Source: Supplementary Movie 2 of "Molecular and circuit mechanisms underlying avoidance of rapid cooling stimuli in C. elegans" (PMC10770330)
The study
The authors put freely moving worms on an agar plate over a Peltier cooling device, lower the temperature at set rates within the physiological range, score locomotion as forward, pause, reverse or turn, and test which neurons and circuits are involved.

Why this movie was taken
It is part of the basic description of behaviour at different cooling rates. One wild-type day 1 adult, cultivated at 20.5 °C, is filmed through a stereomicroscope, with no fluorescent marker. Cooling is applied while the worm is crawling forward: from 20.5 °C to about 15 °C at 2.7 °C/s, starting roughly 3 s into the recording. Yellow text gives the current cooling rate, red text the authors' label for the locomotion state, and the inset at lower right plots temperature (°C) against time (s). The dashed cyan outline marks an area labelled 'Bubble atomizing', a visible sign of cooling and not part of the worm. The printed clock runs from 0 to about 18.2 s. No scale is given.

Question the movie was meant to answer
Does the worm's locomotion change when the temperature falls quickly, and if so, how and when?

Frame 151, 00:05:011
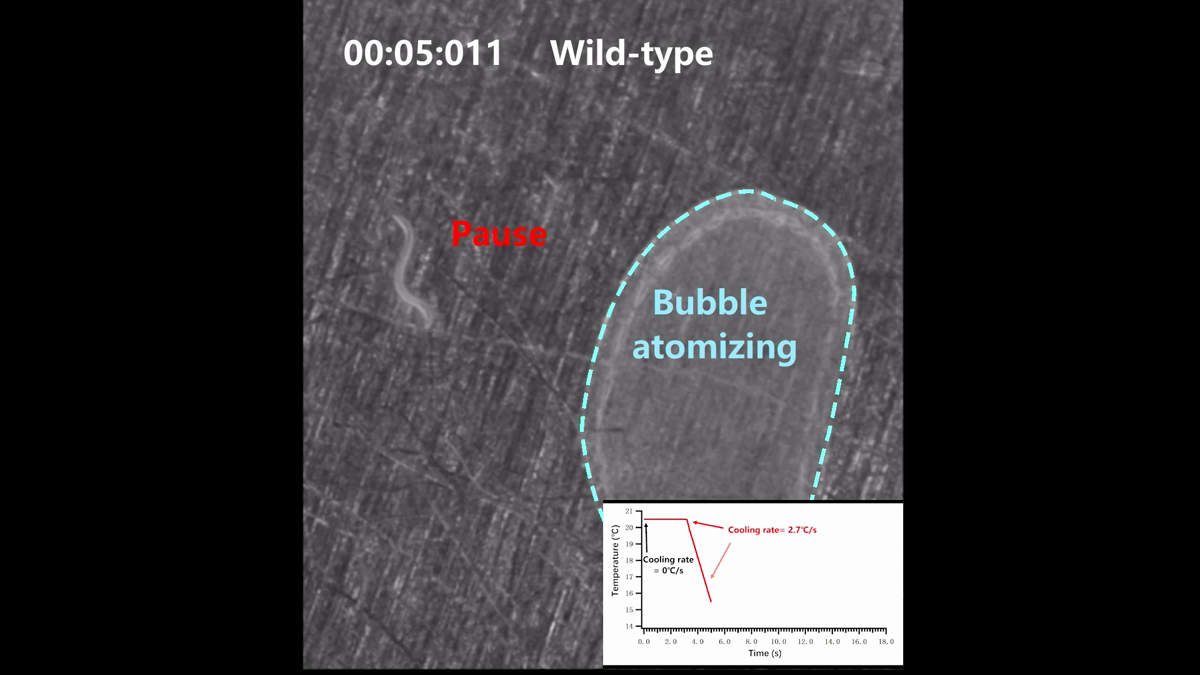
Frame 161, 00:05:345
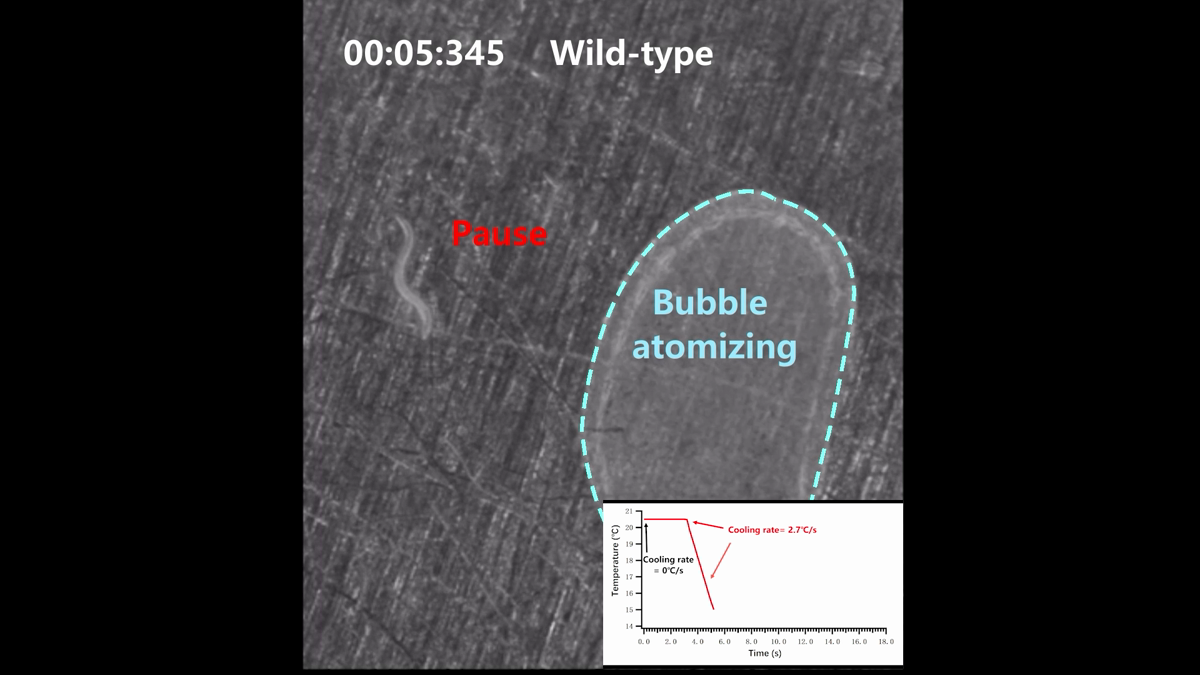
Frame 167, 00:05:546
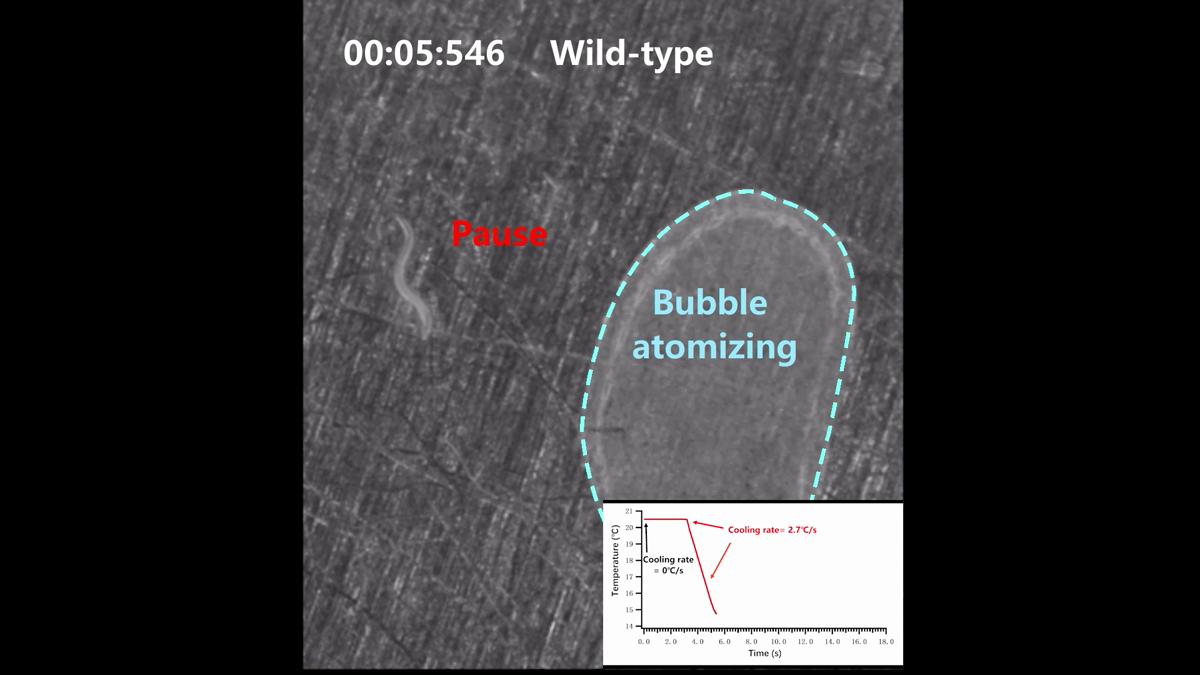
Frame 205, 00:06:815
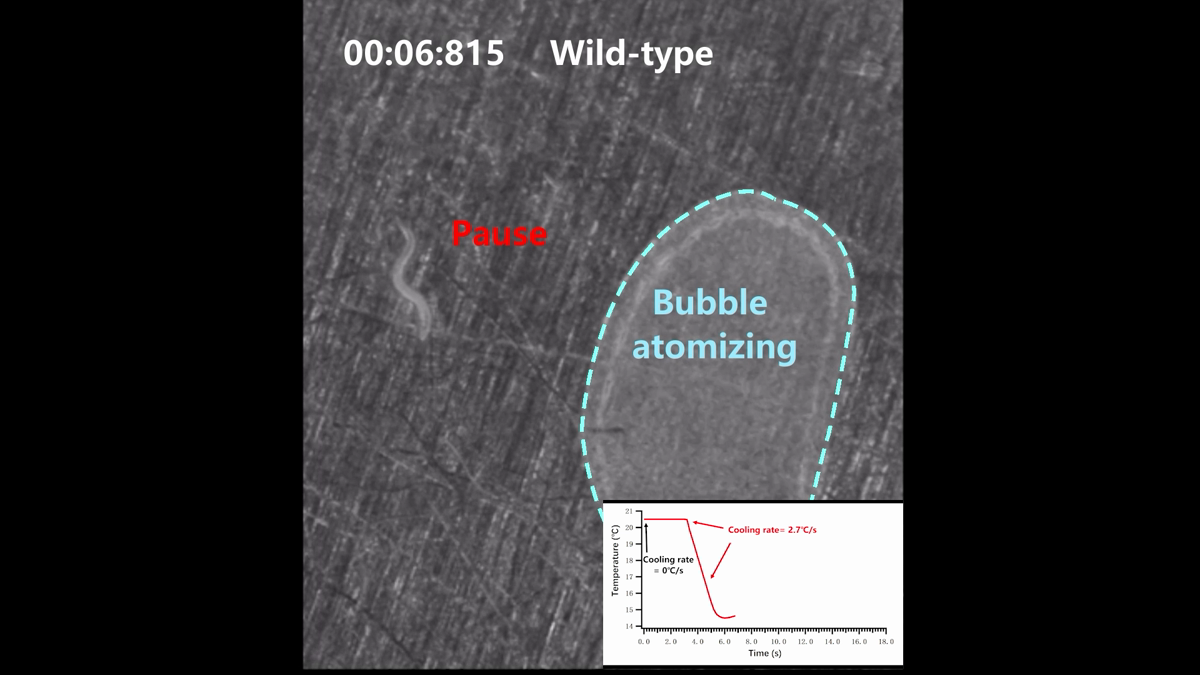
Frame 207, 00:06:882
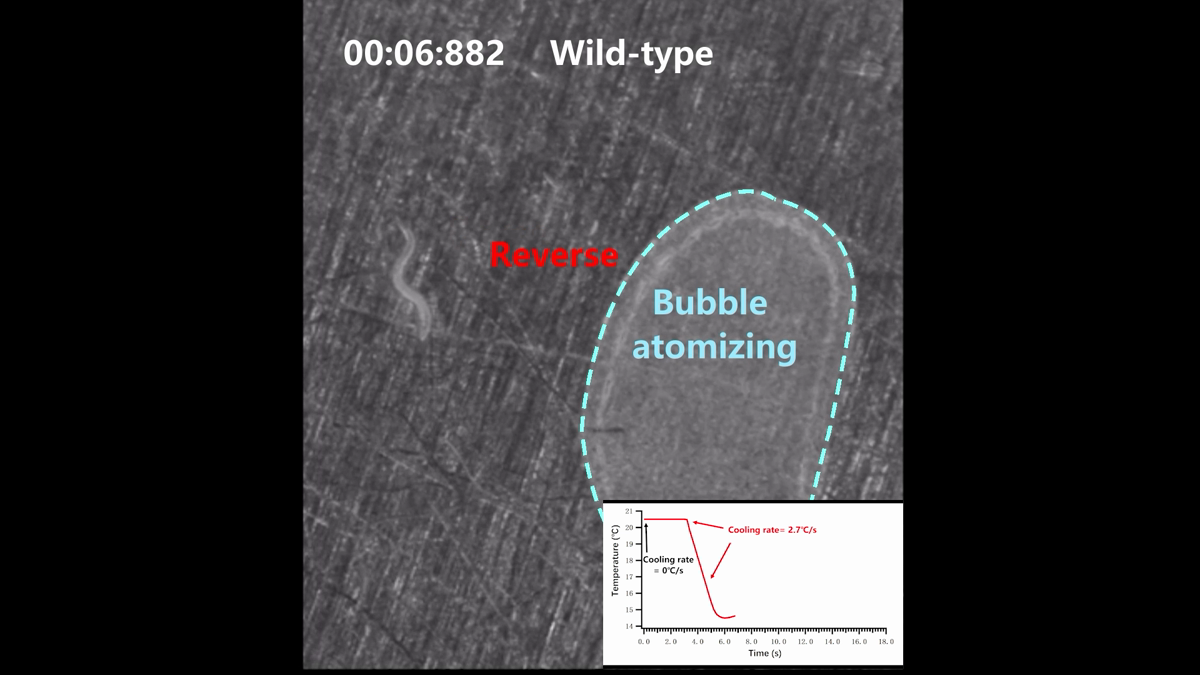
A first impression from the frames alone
The cold pause arrests the head as well as the body, unlike the other halts. Seen: in the halt before cooling, and in two later halts within the reversal (about 9-10.1 s and 16.4-17.3 s), the head tip keeps swinging. During the scored pause the head holds nearly one angle for over a second and the S-shape is kept. Inference: this may be a separate behavioural state, a global stop including head steering, rather than a lapse in body propulsion. Head swings return later at nearly the same temperature (about 15 °C), so cold-slowed head muscle alone is a poor explanation. A stop neuron or a freeze-like state is a guess.

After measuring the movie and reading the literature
Chilled worm stills its head before backing up
After rapid cooling, this one worm held its whole body still, head included, for about 1.5 seconds before backing up, whereas in its three other brief halts the head kept swinging.

What cannot be settled comes first: there is one cooled pause on video, from one worm, and no uncooled scored pause to set beside it. Whether cooling causes the head to stop, and by which neuron, is untested.

What is seen is firm. A worm crawling forward was cooled from 20.5 °C to about 15 °C in two seconds. It stopped, held still, then backed away. I tracked its midline in the 72 distinct images (the movie changes only about four times a second). A fixed rule on body movement finds exactly four halts. In all four the body is about equally still (1.8-2.8). In the cold pause the head is still too: its direction stays within 10° from 5.4 to 6.9 s. In the other three it ranges over 34°, 77° and 66°. So the head is still in 1 of 1 cooled pause and 0 of 3 other halts. Of 58 windows of 0.75 s outside the pause, none is as still. The difference is one of duration: over half a second, 2 of 60 outside windows match it, and single quiet steps occur in two other halts. The scene keeps changing nearby and focus is steady.

The best account is a short posture-holding stop between forward and backward movement. Activating the neuron RIS freezes bending angles, and reversals follow; RIS also matters for head stillness in sleep. That it acts here is a guess. Tyramine-driven head suppression fits less well, because it belongs to the reversal, and this head swings during the reversal. Direct cold slowing is weak but not excluded: the pause is 0.1-0.5 °C colder than the later halts on the plotted curve, which shows controller settings.

Two facts narrow the claim. Pauses are no more frequent with faster cooling (Supplementary Fig. 1h), and occur without cooling (Fig. 1b). And the authors labelled only this halt 'Pause', leaving the head-mobile halts as Forward or Reverse, so a still head may be usual for their pauses. The paper reports pauses, but no passage read treats the head separately. Other movies opened offer no second case.

Deciding test: head-angle range in every scored pause, cooled and uncooled, from the authors' raw videos. Still heads only in cooled pauses would support a distinct state; still heads in both would make this ordinary.

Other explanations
1. Ordinary spontaneous pause, not cold-specific, about 20%. For: one event; uncooled worms also have scored pauses (Fig. 1b); pause ratio is flat across rates (Fig. S1h). Also, the authors' on-screen labels call only this halt 'Pause' and leave the three head-mobile halts as Forward or Reverse, so head-still may simply be what they score as pause, with or without cooling. Against: timing at the end of the ramp.
2. Escape-circuit head suppression (ASH to RIM tyramine, LGC-55), about 15%. For: touch escape stills the head; ASH drives the cooling response; RIM responds in about 40% of cooled worms. Against: known suppression accompanies the reversal; here it precedes it, and the head swings during the reversal.
3. Direct cold slowing, about 10%, raised after the check. For: the pause brackets the inset minimum, about 14.4 °C near 6 s, and runs at roughly 14.4-14.8 °C, so it is 0.1-0.5 °C colder than the later halts (about 14.9 and 15.0 °C; my reading of the curve pixels). Against: such a small difference against 77° and 66° swings; authors put paralysis below about 13 °C. Plotted values are controller settings, so worm temperature is unknown.
4. Frozen or blurred video: excluded.
5. Nose stopped at the bright scratch: open, judged unlikely. My contrast test failed, because the on-screen lettering fell in the measured columns.

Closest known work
Nearest: PMC6736843 (opened). Same: RIS activation freezes posture, reversals follow, natural RIS activity precedes slowing. Differs: not cooling; passages read do not single out head steering in natural stops.
PMC7252393 (opened). Same: scores 'completely immobile' apart from 'head mobile, body immobile'; RIS matters mainly for head stillness. Differs: sleep.
PMC4562599 (opened). Same: head stilled in escape. Differs: during touch reversal.
PMC5189946 (opened). Same: heat-evoked paused state of seconds. Differs: heat; centre-of-mass speed only.
PMC7100941, PMC3703451 (opened): pause as a state in heat escape; head not separated in passages read. PMC8570696: abstract only.
Left as new: a measured head-plus-body arrest in one rapidly cooled worm before its reversal.

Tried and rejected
Frozen video and focus loss: rejected. Reader's choice of halts as bias: rejected, a fixed rule finds the same four. 'Tail starts the reversal first': only creep before 6.9 s, not claimed. Tail tracking failed in places (jumps of 53-58 px at 16.4-17.2 s), so head-end and pixel measures were used there. Scratch-line contrast test: failed, no conclusion. My earlier reading that the paper's pause class mixes head-still and head-mobile stops: dropped, since the labels in this movie point the other way. Searches found no direct match.

